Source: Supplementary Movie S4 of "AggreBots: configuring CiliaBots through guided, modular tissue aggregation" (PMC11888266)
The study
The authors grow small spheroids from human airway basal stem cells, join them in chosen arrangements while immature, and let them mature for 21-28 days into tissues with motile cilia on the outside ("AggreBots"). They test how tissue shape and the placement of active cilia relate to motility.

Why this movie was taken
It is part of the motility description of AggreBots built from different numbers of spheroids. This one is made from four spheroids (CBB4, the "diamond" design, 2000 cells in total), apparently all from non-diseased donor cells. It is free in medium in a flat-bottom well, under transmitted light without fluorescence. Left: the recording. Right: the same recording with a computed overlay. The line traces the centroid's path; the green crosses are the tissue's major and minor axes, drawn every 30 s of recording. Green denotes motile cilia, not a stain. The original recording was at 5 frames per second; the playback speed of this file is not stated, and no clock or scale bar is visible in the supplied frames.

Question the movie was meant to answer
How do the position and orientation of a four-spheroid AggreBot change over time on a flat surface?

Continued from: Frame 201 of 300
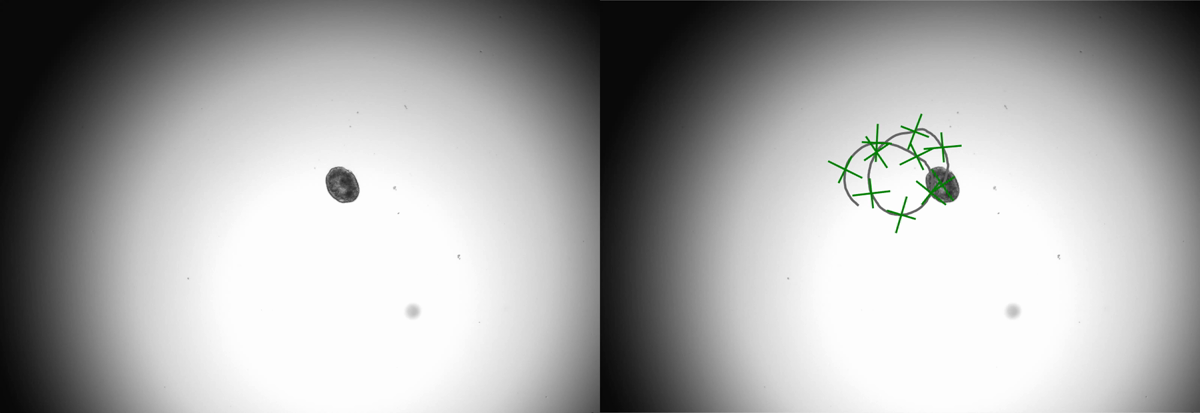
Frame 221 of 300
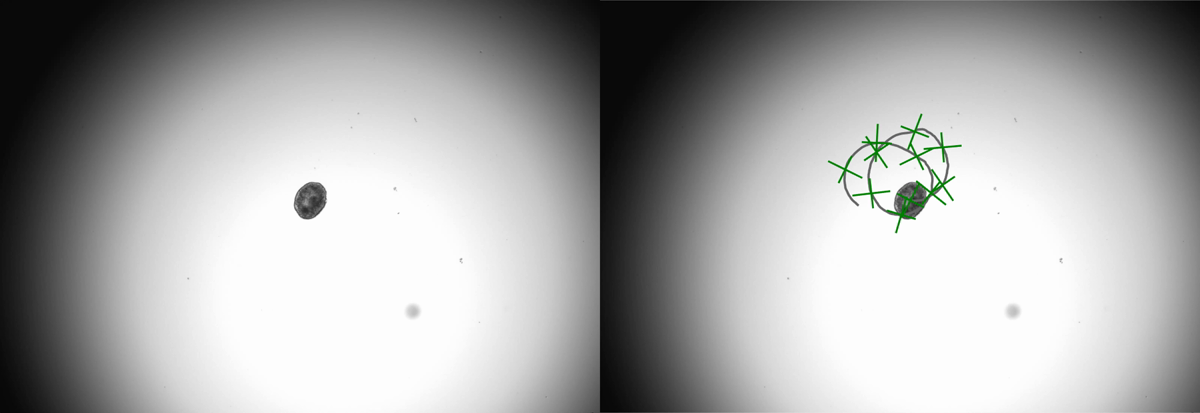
The AggreBot's cilia keep their net thrust and torque, but its pace now shows a pattern around the loop. The tissue covers just over 0.9 of a body length and turns clockwise by roughly 65°, its dark patches again turning as one body; the 30 s since the tenth mark give the same 2° per second or so. Its heading swings by the same 65°, and the long axis stays near 70° to travel, again favouring thrust anchored in the epithelium. It travels about 15% slower here than on the opposite side of this lap, and the first lap also ran slower on this side. A small steady push in one direction, added to the rotating ciliary thrust, would produce both this rhythm and a sideways shift of the loop.

The second lap has now crossed the first and lies about 0.3 of a length inside it. That second crossing is what a displaced loop of similar size should make, and an unwinding spiral should not, so lasting change in the ciliary imbalance looks unlikely.

The one clearly drifting speck moves at under half the tissue's speed, mostly across its course. Its course does not match the loop's shift, so the current it reports is a poor source for that push.

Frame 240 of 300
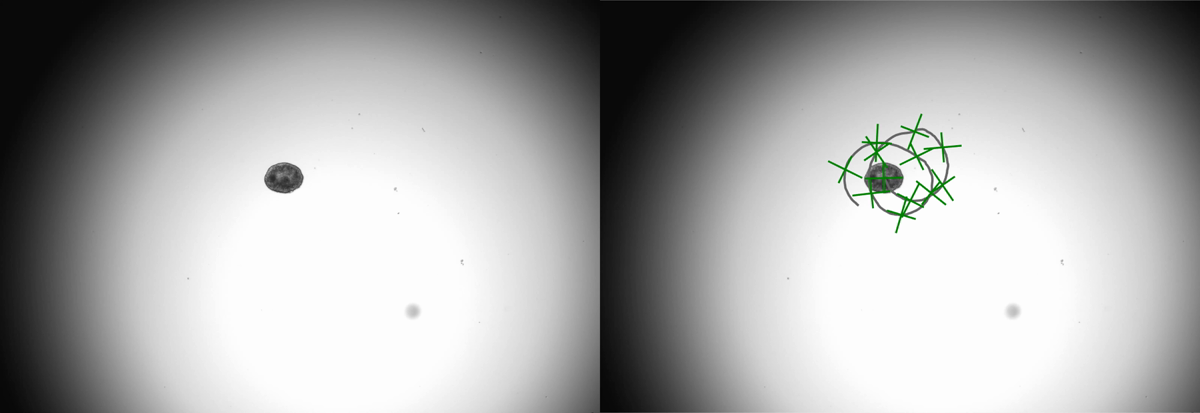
The AggreBot's cilia keep their net thrust and torque as the body passes two full turns and starts a third lap. The tissue covers about 0.9 of its length, slowly regaining speed after the slow side of the loop, and turns clockwise by roughly 60°, its dark patches turning with it. The eleventh mark, left near the start of this stretch, gives a rate still slightly above 2° per second. The heading swings by the same 60°, and the long axis stays 70–75° from travel, so body and thrust remain locked.

The third lap begins 0.4–0.5 of a length inside the second, on the side where the second lay inside the first. A loop shifting step by step could explain this, but so could a tightening one; the far side of this lap should tell them apart.

The one clearly drifting speck moves almost opposite to the tissue at about a third of its speed, while specks near the floor barely creep. The tissue is therefore probably still driven mainly by its cilia.

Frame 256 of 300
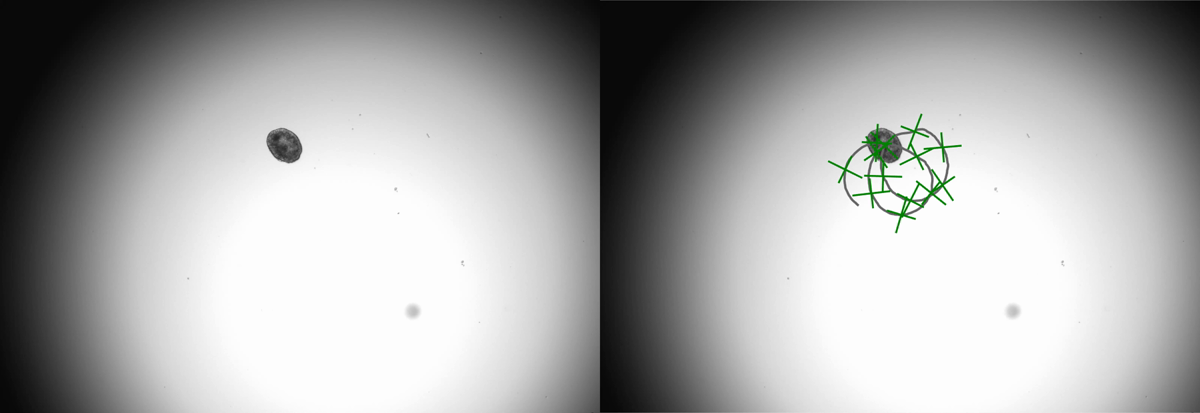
The AggreBot's cilia keep pushing and turning it, and the third lap is now converging on the earlier two. The tissue covers about 0.85 of its length, speeding up slightly as it did on this side of the second lap, and rotates clockwise by just under 50°, its dark patches turning with it; the twelfth mark, left near the start, still fits about 2° per second. The heading swings by nearly the same amount, with the long axis steady at about 70° from travel, again consistent with thrust anchored in the epithelium.

The gap of about 0.4 of a length inside the second lap has nearly closed, close to where the second lap crossed the first. That favours a shifted loop over a uniformly tightening one, though the body hides the exact meeting point and the far side remains the better test.

One speck still drifts largely against the tissue at about a quarter of its speed. Others, in focus ahead of the tissue, only creep at a few hundredths of its speed, so the current close to the floor is far too weak to carry it.

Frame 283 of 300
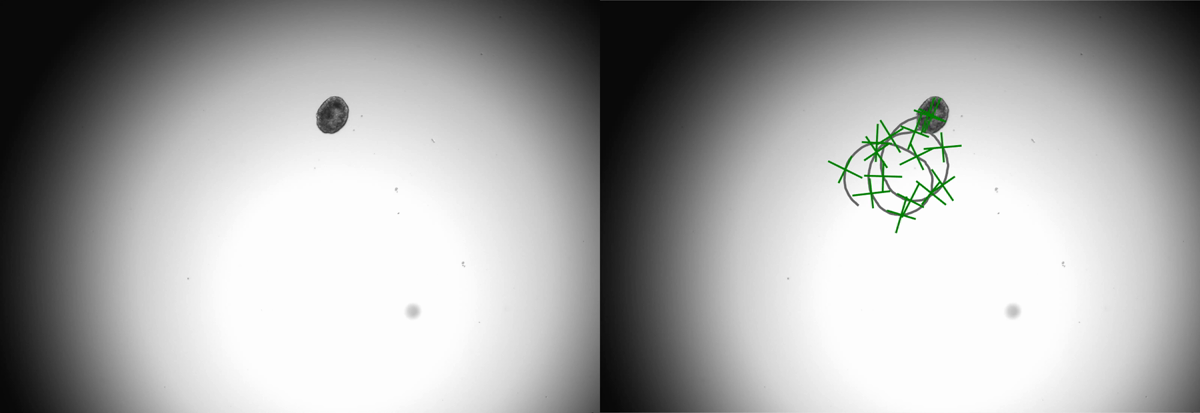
The AggreBot's cilia keep supplying thrust and torque, and the third lap now points to a shifting circle rather than a tightening one. The tissue covers about 1.5 of its lengths at its fastest sustained pace and turns clockwise by roughly 70–75°, while its heading swings by nearly as much. Its long axis goes from about 70° to about 66° from travel, the usual close lock. Turning has slowed a little, to about 1.8° per second at the last two marks, so the arc is wider than at this stage of the first lap; slightly lower net torque or greater rotational drag could explain that.

The path now runs roughly 0.4 of a length outside the second lap. Together with the inward offset at this lap's start, this means that the whole loop has moved. A small steady push, uneven floor drag or small thrust variations could do this.

The stall of the second lap does not recur at the same body orientation, which favours a chance snag there. The two specks ahead have crept only slightly as the tissue approaches, so any flow it drives ahead of itself is still weak at their distance.

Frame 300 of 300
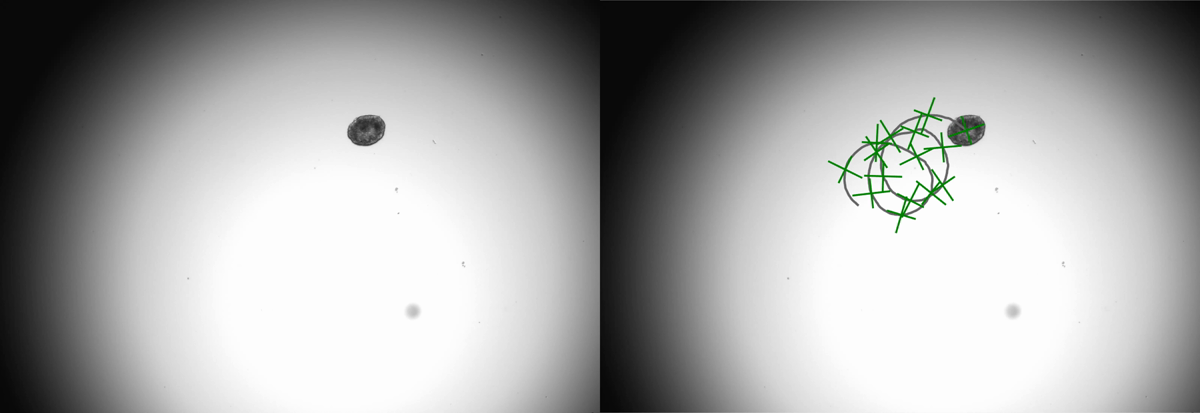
The AggreBot's cilia keep pushing and turning it to the end of the recording, while body and path come slightly apart again. The tissue covers about 0.9 of its length at nearly its usual pace and rotates clockwise by about 45°, near 1.8° per second, but its heading swings only 35–40°. Its long axis ends about 60° from travel. The first lap flattened to the same angle at almost the same body orientation and heading, so this part of the rhythm may depend on orientation; two matching laps are too few to show it.

The third lap now runs roughly 0.75 of a length outside the second. Over about 2.6 body turns, a lasting torque has therefore produced a slowly shifting loop; uneven floor drag, weak flow or varying ciliary balance could explain the shift.

The tissue covers the two specks ahead. The one directly in its path speeds up and moves ahead of the advancing edge before it is reached, so it is loosely settled and the tissue pushes fluid in front of itself. This is the clearest sign of flow made by the moving tissue, although it does not separate ciliary pumping from displacement by the body.

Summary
The AggreBot is fused airway epithelium whose outward-facing multiciliated cells very probably row it through the medium; individual cilia are unresolved. At this scale it moves only while driven, so sustained travel and turning imply a lasting net force and torque from unequal ciliary patches. Times here are inferred from the 30 s crosses (about 1.5 s per frame, roughly 7.5 min overall).

The four spheroids already formed one smooth ellipsoid at the start. By frame 14 (about 20 s) it was travelling and turning clockwise in the image. It covered about 2 body lengths per minute, varying from 1.8 to 2.3 around each loop, and its turning eased from about 2.4° to 1.8° per second. Travel and turning both faltered briefly around frames 160–175 (4.0–4.4 min) and recovered. The first body turn took about 163 s and the second about 175 s, with about 2.6 turns completed by the end. Its outline stayed nearly constant, so it moved as a rigid body.

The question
The AggreBot travels in repeated, clockwise, overlapping loops about two body lengths across, while its long axis turns with it. The long axis usually lies about 65–80° from travel, so body and heading are closely locked except for brief departures to 55–60°. The loop itself shifts by roughly 0.5–0.7 of a length per turn, and the tissue ends about 3.3 lengths from its start.

The movie answers clearly how planar position and orientation change: frames 1, 76 and 134 show the first loop and the start of the second, and frames 221 and 300 the displaced later loops. It answers the cause only partly, because cilia are unresolved. Specks slow and sharpen as they settle, then creep at only about 2–3% of the tissue's speed, so current at the floor is a minor force. In the paper's Movie S6, a single-spheroid tissue with defective cilia stays still, which supports ciliary drive. Flow at mid-height and floor drag remain unmeasured, and absolute speed needs a scale.

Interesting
1. The tissue always turns one way, although fusion has erased the diamond outline. An uneven or misaligned ciliary pattern probably sets the turn (moderately sure); the four-spheroid tissue in Movie S14 circles the other way. In related Anthrobots, preliminary evidence links straight swimming to more bilateral symmetry in ciliation (PMC10811512). Map acetylated tubulin and beating after tracking, then compare with predicted torque; flipping the tissue over should reverse the turn if the pattern sets it.

2. The loop moves toward one side, and the tissue is fastest when heading roughly that way and slower when heading back. A small steady push, about 8% of its speed, would fit both, but sinking specks drift in a direction well away from the average shift. A tilted floor, uneven drag or varying thrust could supply it (sure of the shift, unsure of the cause). Track beads beside the floor, rotate and level the dish, and repeat with cilia-inactive four-spheroid tissue.

3. The path flattens while rotation continues around frames 50–63 and 285–300, at nearly the same body orientation. The event at frames 160–175 differs: travel and turning drop together, then turning surges, like a snag and release (low to moderate confidence; no obstacle is visible). Record more laps with high-speed ciliary imaging, and vary the floor coating.

